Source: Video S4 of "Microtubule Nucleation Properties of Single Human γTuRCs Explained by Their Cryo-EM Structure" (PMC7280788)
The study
The authors purify tagged, biotinylated γTuRC, a large complex known as the major microtubule nucleator in cells, from a human cell line. They fix it to glass and watch microtubules in real time by TIRF microscopy, which images only a thin layer near the glass; they also study the structure of the complex.

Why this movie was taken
It belongs to a series in which the amount of γTuRC on the glass is varied and tubulin is kept at 15 µM. No cells are present, only purified proteins. The three panels, left to right, are surfaces prepared with 47, 187 and 373 pM γTuRC. The grey signal is CF640R-labelled pig brain tubulin (about 5% of the tubulin is labelled), so it shows microtubules; γTuRC itself is not shown in this channel. Temperature 33°C. The printed clock runs from 00:00 to 20:00 (min:s); time zero is 2 min after the sample was placed at 33°C. Scale bar 20 µm.

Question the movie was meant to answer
Does the amount of γTuRC on the surface affect the number of microtubules over time, or their growth?

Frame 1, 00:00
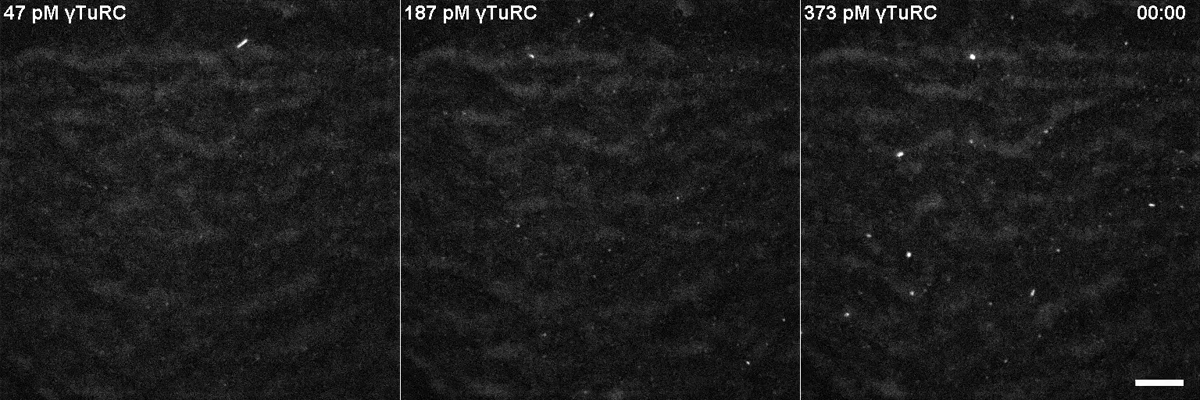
This is microtubule birth rebuilt from purified parts: γTuRC fixed to glass, with soluble αβ-tubulin around it. Tubulin rarely starts a filament unaided, because the first small assemblies fall apart faster than they grow. γTuRC, known from structural work as a cone-shaped complex presenting γ-tubulins in a helical arrangement, offers a template for that first turn. It is thought to cap the minus end, leaving the plus end to elongate by adding GTP-tubulin. With tubulin held at 15 µM, the three surfaces test whether more γTuRC produces more microtubules, changes how fast each grows, or both. If each complex acts independently, number should scale with γTuRC while growth speed, set by free tubulin, should not.

Two minutes after warming, the system has barely begun to nucleate. The 47 pM surface carries one clear short microtubule a few micrometres long, the 187 pM surface several small spots, and the 373 pM surface the most, including a short rod in the close-up. The compact spots are probably newborn microtubules too short to resolve, but some could be tubulin aggregates; only elongation will tell. The early ranking fits dose-dependent nucleation, though counts are small, and the lone 47 pM filament could have formed spontaneously in solution and landed.

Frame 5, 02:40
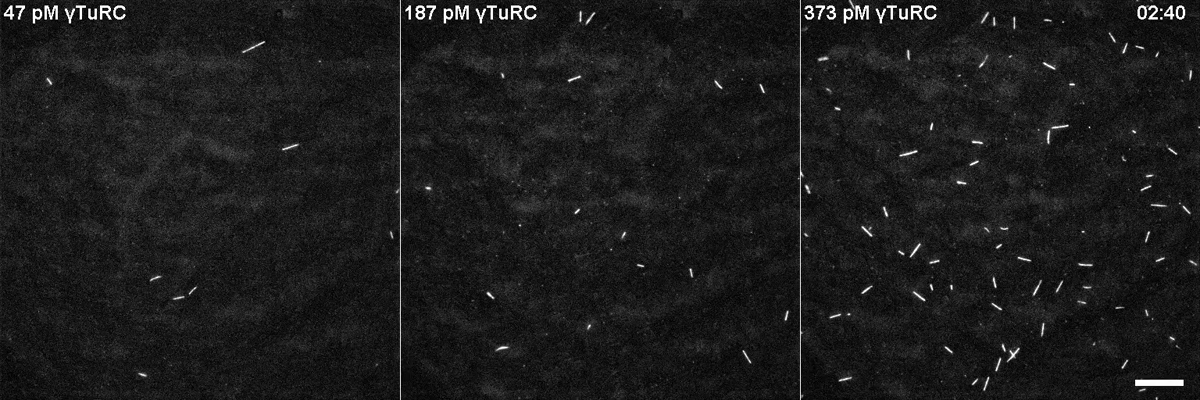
Nucleation is now well under way, and γTuRC amount is mainly setting how often microtubules are born. Over 160 s, the 47 pM surface reaches roughly 8 filaments, 187 pM under 20, and 373 pM about 70–80. Doubling γTuRC at the top of the range raises the count about fourfold, so output is not simply proportional here; uneven capture or small-number variation could contribute.

Births are staggered: new short rods keep appearing among longer ones, as expected if each template must wait for a rare, stable first tubulin assembly. Several spots I called ambiguous have elongated, confirming them as young microtubules. Clear examples lengthen from one end while the other stays nearly fixed, consistent with a γTuRC-anchored minus end and a free plus end. The first 47 pM filament swivels in place, suggesting a single tether.

Traceable filaments at 47 and 373 pM both grow roughly 1.5–2 µm/min, as expected if free tubulin sets elongation. No clear shortening is visible.

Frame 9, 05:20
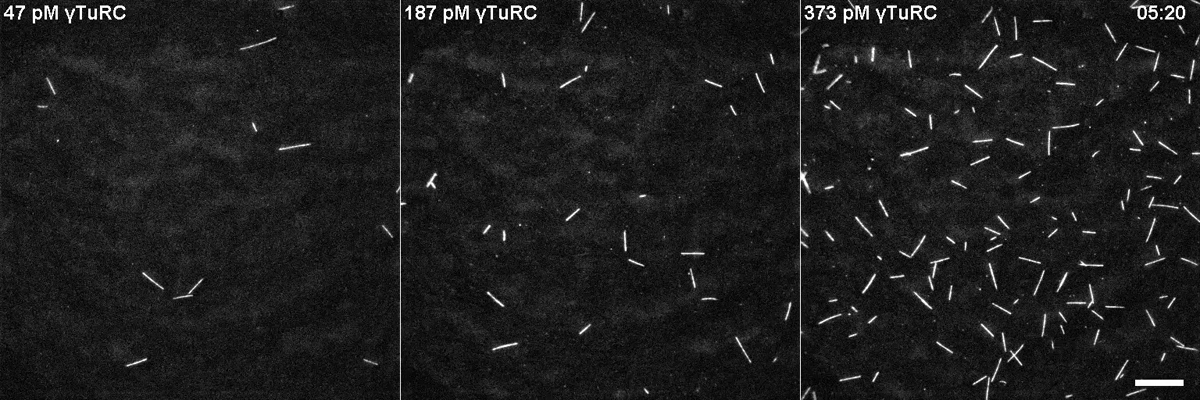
ΓTuRC keeps producing new microtubules while existing ones elongate, so the three surfaces diverge mainly in number. Counts rise to about a dozen at 47 pM, 25–30 at 187 pM and roughly 120 at 373 pM. The last twofold step still gives more than a twofold difference. At 373 pM, new short rods appear among much longer neighbours, so nucleation remains staggered and is not visibly exhausted.

Not every arrival is a birth. Several filaments appear already about 5 µm long within 40 s, too long for growth at the measured speed. One at 373 pM nearly vanishes and then returns at the same site, and another swings to a new angle. They are probably tethered at one end and pivoting into the thin TIRF layer, though some could have landed from solution.

Traceable filaments still extend mostly from one end, at about 1.5–2 µm/min at both 47 and 373 pM. I see no clear catastrophe, so growth still dominates and free tubulin is probably not yet limiting.

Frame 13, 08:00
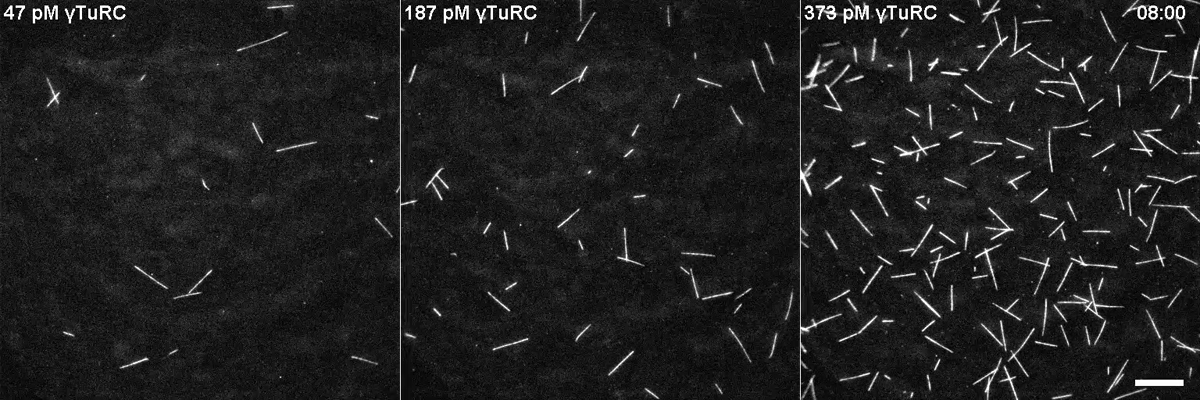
ΓTuRC keeps starting microtubules at a fairly steady pace. Over 160 s, counts rise from about 12 to 19 at 47 pM, from under 30 to about 45 at 187 pM, and from roughly 120 to 170 at 373 pM, where crossings now make undercounting likely. Neither usable templates nor tubulin appear exhausted, and new rods still emerge on bare glass between long neighbours.

Not every filament looks γTuRC-born. At 47 pM, at least three, including the very first, lengthen at both ends, the slower end by about 0.3–0.6 µm/min, while most others keep one end fixed. In other work γTuRC-born microtubules grew only at the plus end, whereas spontaneous ones, forming above about 14 µM tubulin, grew at both (PMC7338055). These few probably formed in solution and landed.

Elongation is similar on all three surfaces, mostly about 1.3–1.9 µm/min, so density sets birth frequency rather than growth speed. At 373 pM one filament appears already about 5 µm long, probably swinging into the TIRF layer. At 47 pM a short filament rotates as it lengthens, consistent with a single tether. I see no clear catastrophe.

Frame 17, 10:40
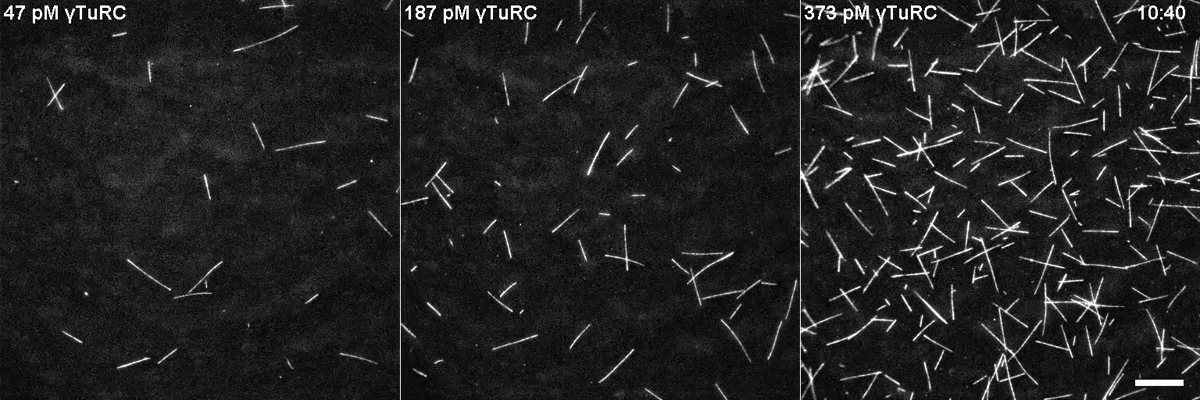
ΓTuRC is still starting microtubules at a nearly constant rate almost 13 minutes after warming, so many templates probably remain unused, each with a low chance of firing. Counts reach roughly 27 at 47 pM, about 65 at 187 pM and over 200 at 373 pM, where crossings make this a minimum. In the 373 pM close-up, more than a dozen new rods emerge between long neighbours. Elongation has not slowed; even 200 such filaments should use only a tiny fraction of the tubulin in a typical chamber.

Long filaments now arrive in two ways. At 187 pM a compact spot brightens, then within 40 s becomes a filament about 19 µm long, still rooted there, so it probably grew out of the TIRF layer for minutes and tipped down. Another 187 pM filament, already about 16 µm long when it appeared at 08:00, now grows at both ends, near 1.7 and 0.3 µm/min. That fits a free, spontaneously formed microtubule that landed.

At 373 pM one growing tip curls into a tight hook about 1 µm in radius at 10:00 and is straight again by 10:40. Thermal motion should not bend a complete tube so sharply, so the tip was probably incomplete or briefly caught.

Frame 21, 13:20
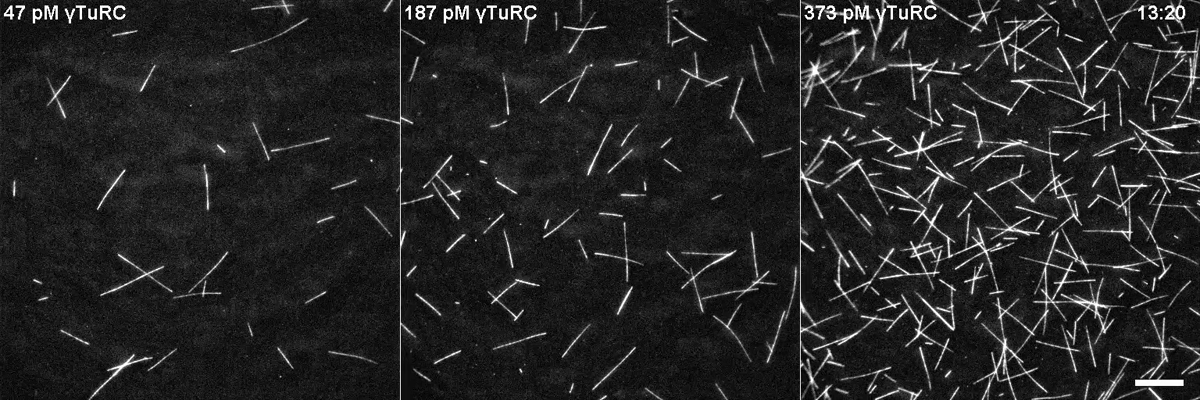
ΓTuRC is still firing 15 minutes after warming, and no surface has reached a plateau. Counts rise to roughly 35 at 47 pM, about 80 at 187 pM and probably beyond 250 at 373 pM, where crossings make any count a minimum. New rods still emerge in the remaining gaps there.

At 47 pM, part of the gain is not new birth: one filament about 16 µm long and another over 20 µm long each appear within 40 s, and a third long one arrives by 13:20. They had probably grown for minutes outside the TIRF layer, then tipped down or landed from solution. Similar sudden arrivals, about 15–20 µm long, occur at 187 pM. Such arrivals, including any spontaneously nucleated filaments, weigh most heavily where γTuRC is scarce.

Traceable 373 pM filaments still extend at about 1.5–2 µm/min, so tubulin supply still supports growth despite crowding. One short filament there loses nearly half its length between 12:00 and 12:40, then holds steady; brief depolymerization, breakage or loss of an overlapping filament could explain it.

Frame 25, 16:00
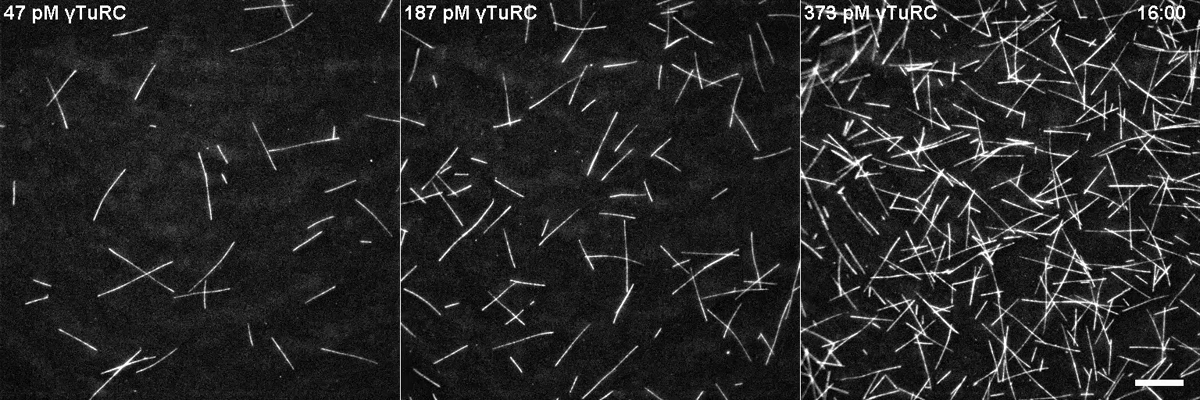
ΓTuRC continues to start microtubules almost 18 minutes after warming, so templates still have not run out. Counts reach roughly 41 at 47 pM, about 95 at 187 pM and probably at least 300 at 373 pM, where overlap makes the number least certain. The two sparser surfaces have gained filaments at nearly constant rates since early on, near 3 and 6 per minute.

Crowding now creates contacts that resemble branches. In the 373 pM close-up, a new rod appears apart from its neighbour and grows from about 3 to 6–7 µm in two minutes; the neighbour's advancing tip then meets it, leaving an L-shaped pair. With no branching factor described, chance encounters probably explain such pairs. The rod's growth, near 2 µm/min, also shows that tubulin is not yet limiting.

Some gains are arrivals: a filament over 20 µm long appears at 187 pM by 14:40, and one about 14 µm long at 373 pM by 14:00. Both probably tipped down after growing outside the TIRF layer, or landed from solution. I see no clear catastrophe.

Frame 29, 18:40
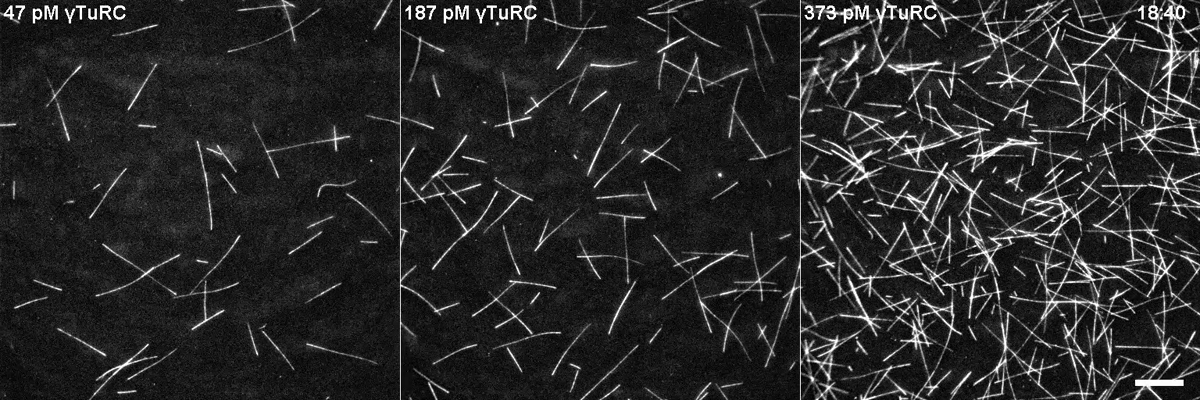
ΓTuRC is still adding microtubules more than 20 minutes after warming, while existing ones keep elongating. Counts reach about 50 at 47 pM and roughly 110 at 187 pM; at 373 pM they exceed 300, but overlap hides many births. Several tiny rods emerge in the remaining gaps there. One long 373 pM filament gains about 5 µm from one end while the other stays fixed, near 1.9 µm/min. Arrivals continue: at 373 pM, a filament about 20 µm long appears by 17:20, too fast for growth.

At 47 pM, a microtubule that has grown straight from one end since 10:40 now bends. It is still straight at 16:40 and about 16 µm long; by 17:20 its shaft is wavy, and by 18:40 its growing end is hooked, although it has lengthened to about 19 µm and its far end has not moved. Microtubules are too stiff for thermal motion alone to do this readily, so its advancing tip or shaft probably stuck to the glass while growth continued, or a lattice defect imposed a curve.

Another 47 pM filament dims and shortens after 18:00; tilting or depolymerization could explain it. A bright 187 pM spot shifts by about 6 µm in 40 s, so it is probably a drifting tubulin aggregate rather than a tethered, standing microtubule.

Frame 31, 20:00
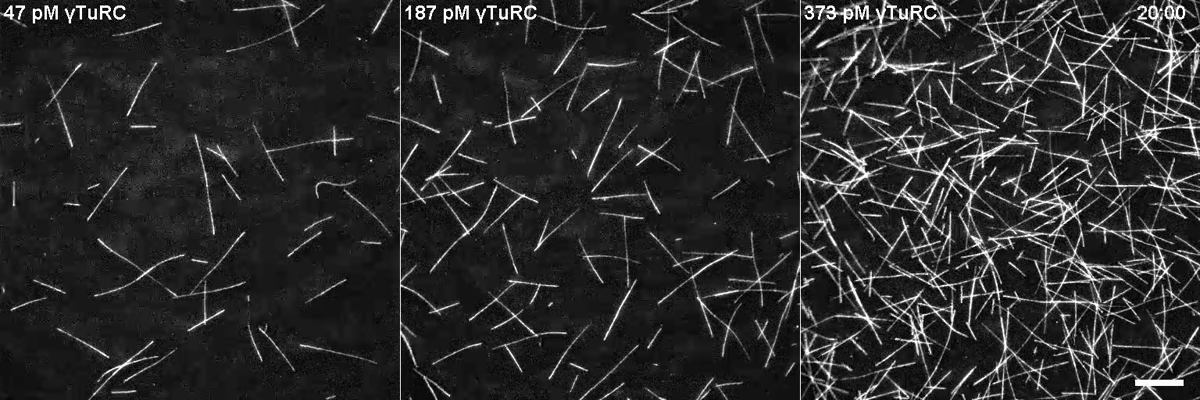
ΓTuRC is still nucleating at 20:00, about 22 minutes after warming, so the system ends without a plateau. Counts reach about 55 at 47 pM, roughly 115 at 187 pM and probably well over 300 at 373 pM. In the 373 pM close-up, a tiny rod still emerges between two long parallel filaments and lengthens. Isolated filaments grew at a median of about 1.6, 1.5 and 1.7 µm/min at 47, 187 and 373 pM. γTuRC density therefore sets microtubule number, with no substantial effect on growth speed. The dependence is not proportional; spontaneous arrivals inflate the 47 pM count, and capture may vary.

Four long 47 pM filaments have crept outward at their slower ends for minutes, at about 0.3–0.5 µm/min. So steady a movement fits an uncapped minus end, as expected after spontaneous nucleation, better than two overlapping microtubules. Most isolated filaments on all three surfaces kept one end fixed, as expected of a γTuRC cap.

The bent 47 pM filament lengthens to about 22 µm while its growing end curls more tightly, so bending has not stopped assembly. The bright 187 pM spot disappears without leaving a filament, as expected of a loose aggregate.

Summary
Surface-fixed γTuRC templates the difficult first step of microtubule assembly; free tubulin then elongates each filament. At 00:00 there is one clear short microtubule at 47 pM and small spots and rods at the higher doses. By 05:20, about 12, 25–30 and 120 filaments are present at 47, 187 and 373 pM. Births stay staggered, with new rods appearing among long neighbours, so counts reach about 27, 65 and over 200 by 10:40, and 41, 95 and at least 300 by 16:00. At 20:00 they are about 55, 115 and probably well over 300, with no plateau; the two sparser surfaces gain near 3 and 6 filaments per minute almost throughout.

Most traceable filaments lengthen from one end only, consistent with minus ends held by γTuRC and free plus ends. About four of twenty followed at 47 pM, and at least one at 187 pM, also grow slowly at the other end, at about 0.3–0.5 µm/min, and probably formed spontaneously. Some long filaments appear suddenly, tipping into the TIRF layer or landing from solution. Clear catastrophes are not seen, although a few filaments shorten ambiguously. Growth therefore dominates, and tubulin does not visibly run out.

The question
Yes for number: more γTuRC gives more microtubules throughout, clearest at 05:20 and 10:40, before crowding hides births at 373 pM. The ranking persists to 20:00. No substantial effect on growth: median speeds of isolated filaments are about 1.6, 1.5 and 1.7 µm/min at 47, 187 and 373 pM, with overlapping ranges.

The movie therefore answers both parts in direction. It cannot give the exact dose relationship, because it shows one field per dose, has no γTuRC-free surface and does not show γTuRC, so bound complexes cannot be counted and spontaneous arrivals only partly recognised.

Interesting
1. *Uneven dose response and two-ended growers.* At 05:20, fourfold more γTuRC (47 to 187 pM) gives roughly twice the filaments; the next doubling gives about four times. Removing the 47 pM filaments that grow at both ends, as spontaneous microtubules do in other work (PMC7338055), raises the first step to about threefold but leaves the second steep. Nonlinear capture is likely; cooperation between complexes is a weaker possibility. Confidence in the pattern is moderate, in its cause low. Test: count labelled γTuRC per field, score one-ended and two-ended growth, and include a γTuRC-free control.

2. *Long, variable waiting times.* Births continue for 20 minutes, suggesting each complex fires rarely. A companion movie at a fixed 373 pM points to a cooperative first step: by 20:00, 7.5 µM tubulin gives only a couple of filaments, 12.5 µM roughly a hundred and 20 µM an uncountable mat. In Xenopus γTuRC the rate-limiting step involves about four tubulin dimers (PMC7338055), and half of the vertebrate ring deviates from microtubule geometry (PMC8061689). Confidence in staggering is high, in the mechanism moderate. Test: time births on individual labelled complexes across tubulin concentrations.

3. *Bent, still-growing microtubules.* One 47 pM filament grows straight until 16:40, then its shaft bows and its growing end hooks, while it lengthens from about 16 to 22 µm by 20:00. At 373 pM another tip curls at 10:00 and straightens within 40 s. Growth against a stuck tip, an incomplete tip or a lattice defect could explain them. Confidence that they bend while growing is high for the first, in cause low. Test: image faster and in three dimensions, sever the bent filament by laser, and vary surface passivation.

